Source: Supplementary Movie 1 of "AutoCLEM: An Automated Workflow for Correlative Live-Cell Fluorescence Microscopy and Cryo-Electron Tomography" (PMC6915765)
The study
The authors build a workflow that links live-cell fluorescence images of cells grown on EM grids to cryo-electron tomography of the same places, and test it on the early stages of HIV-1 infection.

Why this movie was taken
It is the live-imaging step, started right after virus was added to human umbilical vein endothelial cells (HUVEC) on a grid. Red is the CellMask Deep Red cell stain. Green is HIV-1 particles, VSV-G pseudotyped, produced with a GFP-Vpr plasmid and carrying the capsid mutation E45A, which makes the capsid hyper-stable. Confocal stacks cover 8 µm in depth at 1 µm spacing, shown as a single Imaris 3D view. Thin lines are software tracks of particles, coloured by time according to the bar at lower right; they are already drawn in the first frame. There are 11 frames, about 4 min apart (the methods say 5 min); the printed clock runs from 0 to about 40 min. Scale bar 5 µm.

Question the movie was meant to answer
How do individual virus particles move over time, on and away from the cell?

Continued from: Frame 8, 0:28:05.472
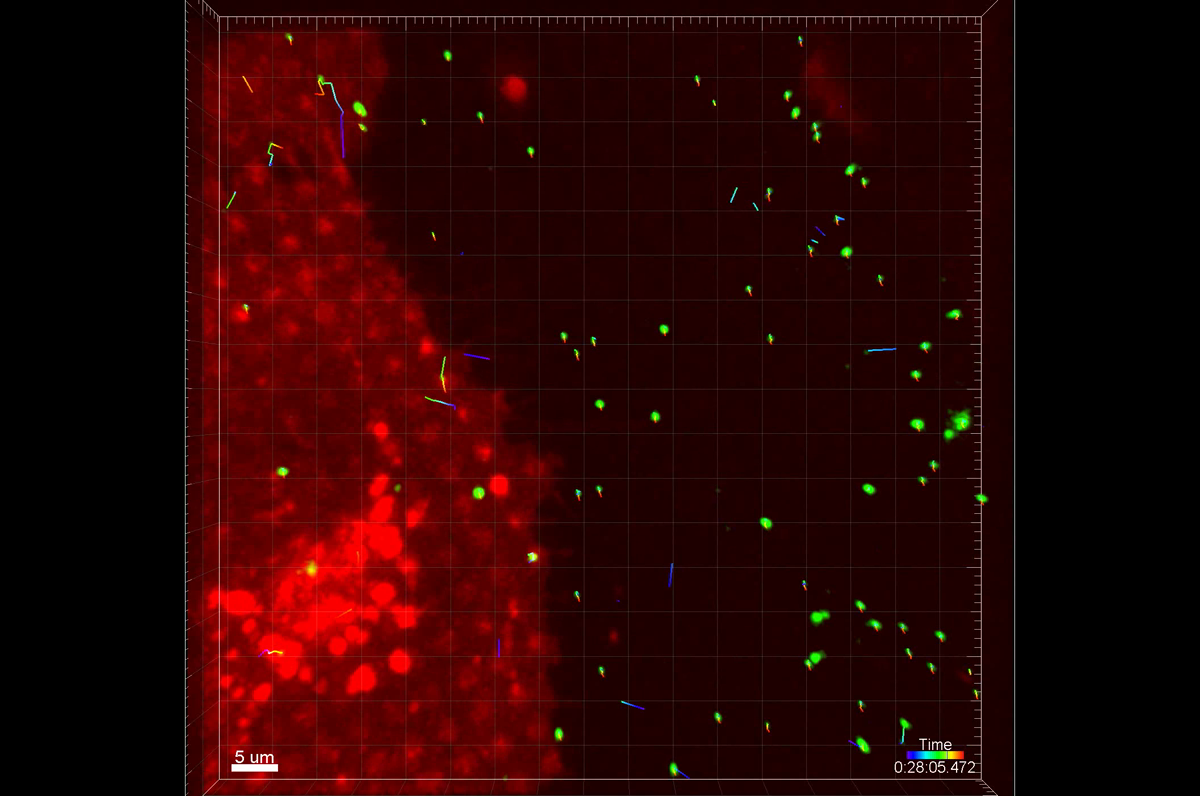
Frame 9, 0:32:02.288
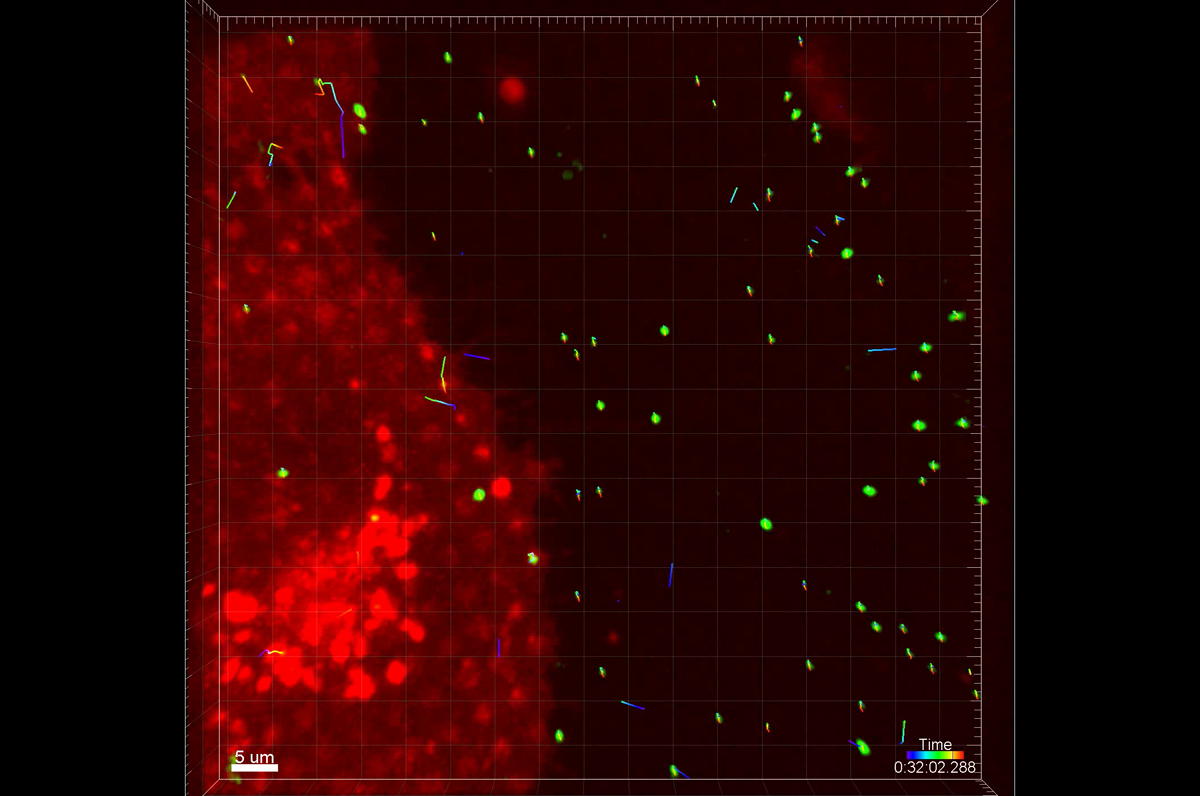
A virion may now be reaching the cell's perinuclear organelles, although uptake is still unproven. Both GFP-Vpr spots seen there four minutes ago are gone, and one compact spot overlies the upper end of the CellMask-rich cluster. It lies about 4 µm inward of where the dimmer spot was beside the file, a distance endosomal transport could easily cover. No track links the two, so a different virion at another depth remains possible; persistence at this site would favour uptake. On the cluster's far side, the faint patch tracked since time zero has shrunk to a compact spot and shifted only about 2 to 3 µm in all.

Over the film, the large clumps have left, and the compact particles remaining at those places were already bound before the clumps came, so this virus passed without visible capture. Faint new groups mark continued circulation. The bright particles over the cell stay put, including the one beside the large CellMask body, so that contact has not led to transport.

The file's innermost body seems to join the cluster, while bodies on its lower side shift 1–2 µm. The lower margin draws back by 1–2 µm, continuing its protrusion–retraction cycle, and the faint sheet at the film's far edge extends slightly.

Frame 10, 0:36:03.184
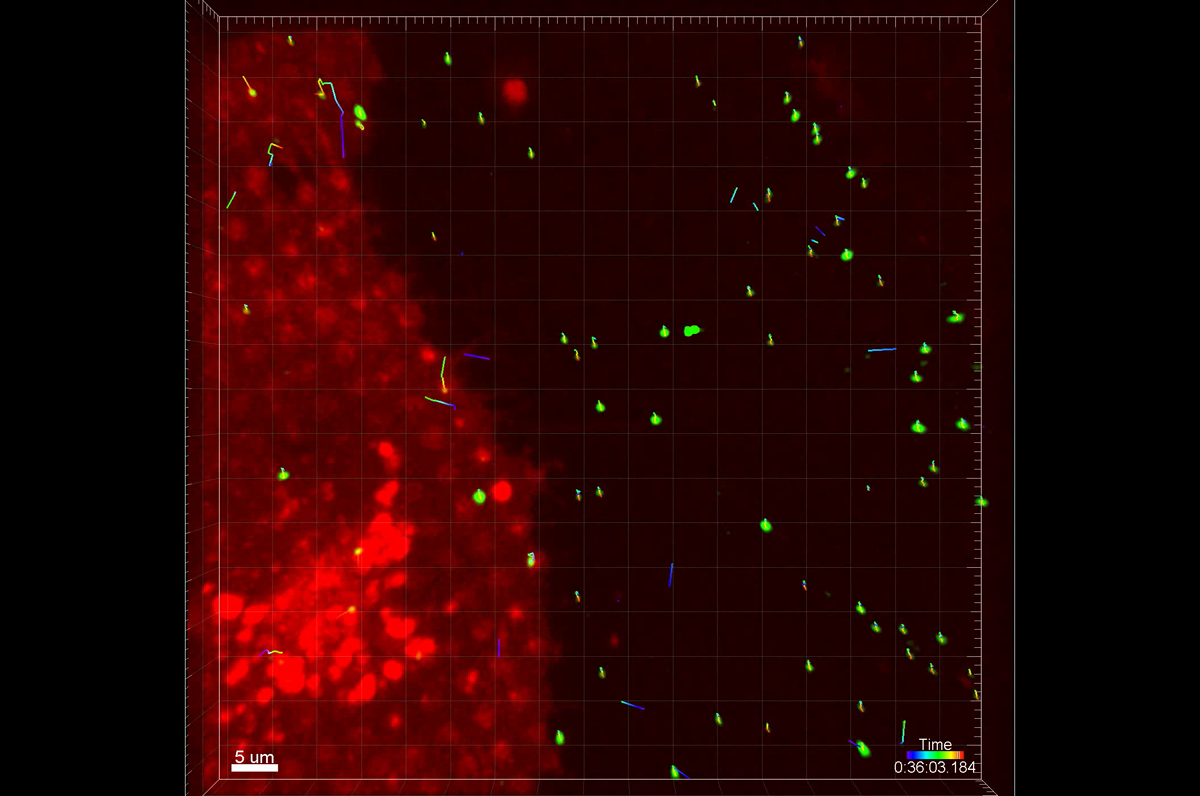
One virion may be travelling inward along the organelle file, though uptake is still unproven. The single GFP-Vpr spot at the upper end of the CellMask-rich cluster is gone, and two compact spots now sit deeper, each on a short late track. The nearer is about 4 µm from the old site, in almost the same direction as the previous 4 µm step, so endosomal carriage gains support; but the software does not join them, and a different virion could have come into view. Because a track needs at least two time points, these spots probably last into the next frame, unlike most passing groups. Dimmer spots lie near the cluster's lower edge, one about 1 µm from where the long-tracked far-side spot was last seen.

Near the margin, the virion apparently retained since about 20 minutes creeps about half a micron, and the upper-margin one moves about 1 µm; the bright ones stay put. On the film, a bright particle bound since the start has gone, so even long-held particles can be lost, while a bright double clump shows that free virus still circulates.

The file's outermost CellMask body moves nearly 2 µm toward the cluster while lower bodies spread apart, again fitting bidirectional traffic. The distant faint sheet recedes, so its extension was not sustained.

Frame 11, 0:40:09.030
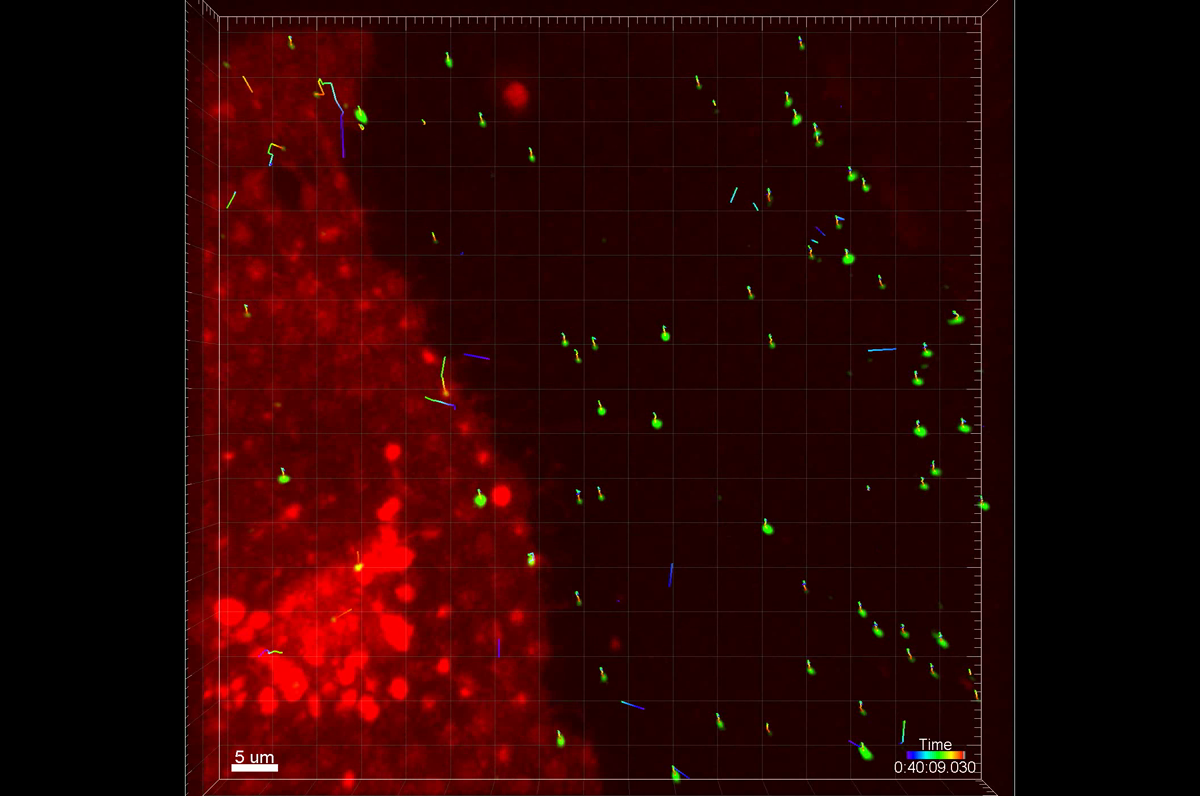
The case for virus uptake strengthens, because both GFP-Vpr spots among the perinuclear organelles have persisted, unlike most passing groups. The upper one shifts nearly 2 µm, the adjoining CellMask-rich mass and the inner body of its file move 1.5 to 2 µm in the same direction, and the cluster as a whole shifts about 1 µm that way. Such co-movement suggests that the virion rides in or on an endosome or lysosome, though membrane moving with the whole cluster could also carry it. The other spot travels about 2 µm a different way and dims, perhaps from a depth change or GFP-Vpr loss. Neither path leads back to the margin, so their entry was not seen, and fusion remains untested.

Film particles shift only about 0.3 to 0.4 µm, so stage drift cannot explain these steps. The bright particles over the cell also hold still, probably bound outside or in immobile compartments. One tracked particle near the upper margin is no longer visible, and the double clump on the film has gone, as expected for loosely bound virus.

At the cell's lower end, the margin pushes out 4 µm or more, while the upper margin draws back 1 to 3 µm and fine projections between them withdraw, so edge remodelling continues.

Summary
HIV-1 particles settle onto an endothelial cell and the bare film, where some bind and others diffuse away. VSV-G normally leads bound virions into endosomes, where acidification triggers fusion. GFP-Vpr marks particle position but cannot show that step here.

Compact particles accumulated mainly during the first 12 minutes. Loose GFP-Vpr groups came and went throughout, probably free virus. One group reached the cell margin at 20 minutes; a single particle then moved about 4 µm from that site by 40 minutes, staying within about 3 µm of the edge. It may have come with the group or be a dim particle already parked there. Another particle travelled along the upper margin, fastest in the first four minutes. A dim one deeper in the cell crept inward and was no longer visible by 28 minutes. A faint spot on the far side of the perinuclear CellMask-rich bodies lasted from time zero to 32 minutes. Single spots also lay progressively farther inward along the organelle file at 28, 32 and 36 minutes, and two spots persisted in the cluster at 36 and 40 minutes, consistent with endosomal carriage, but entry was not seen.

Meanwhile the cell's margin cycled locally between protrusion and retraction, its lower end ending about 6 µm farther out, and CellMask-rich bodies moved both inward and outward, probably along microtubules.

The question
The movie answers partly. Away from the cell, it is fairly clear: captured particles share a drift of roughly 1 µm or less (compare 0, 20 and 40 minutes), while unbound ones change position or vanish between frames. Binding is sometimes reversible; a bright film particle present through 32 minutes is gone at 36.

On the cell, behaviour is mixed. Several bright particles only drift like those on the film, while a few move independently by 1–4 µm per interval (0–20 minutes at the upper margin, 20–24 at the particle left on the margin, 36–40 near the nucleus). Four-minute sampling and projection leave speed, mechanism, uptake and fusion unresolved.

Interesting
1. A GFP-Vpr spot appears to step about 4 µm inward twice between 28 and 36 minutes, then nearly 2 µm more with the CellMask-rich bodies around it. Only the last step was joined by the software, and the whole cluster shifted about 1 µm the same way. This could mean carriage in endosomes or lysosomes; confidence is low to moderate. Imaging every second with Rab5, Rab7 or LAMP1 markers, with and without nocodazole, would test it.

2. Bright particles stay fixed on the cell while others move. They may be clumps held outside, or virions in stationary compartments. The difference is clear, its cause uncertain. An acid wash or a non-permeating anti-VSV-G antibody would separate surface from internal virus; a membrane-dye virion label would help test fusion.

3. The upper-margin particle covers about 9 µm by 20 minutes, first along the edge, then slowing; it ends about 5 µm inside the edge, partly because the margin advanced around it by 24 minutes. Surface drift with membrane flow or vesicle transport could explain this. The path is reasonably certain, the mechanism is not. Fast imaging with actin and microtubule reporters, then latrunculin or nocodazole, would distinguish them.

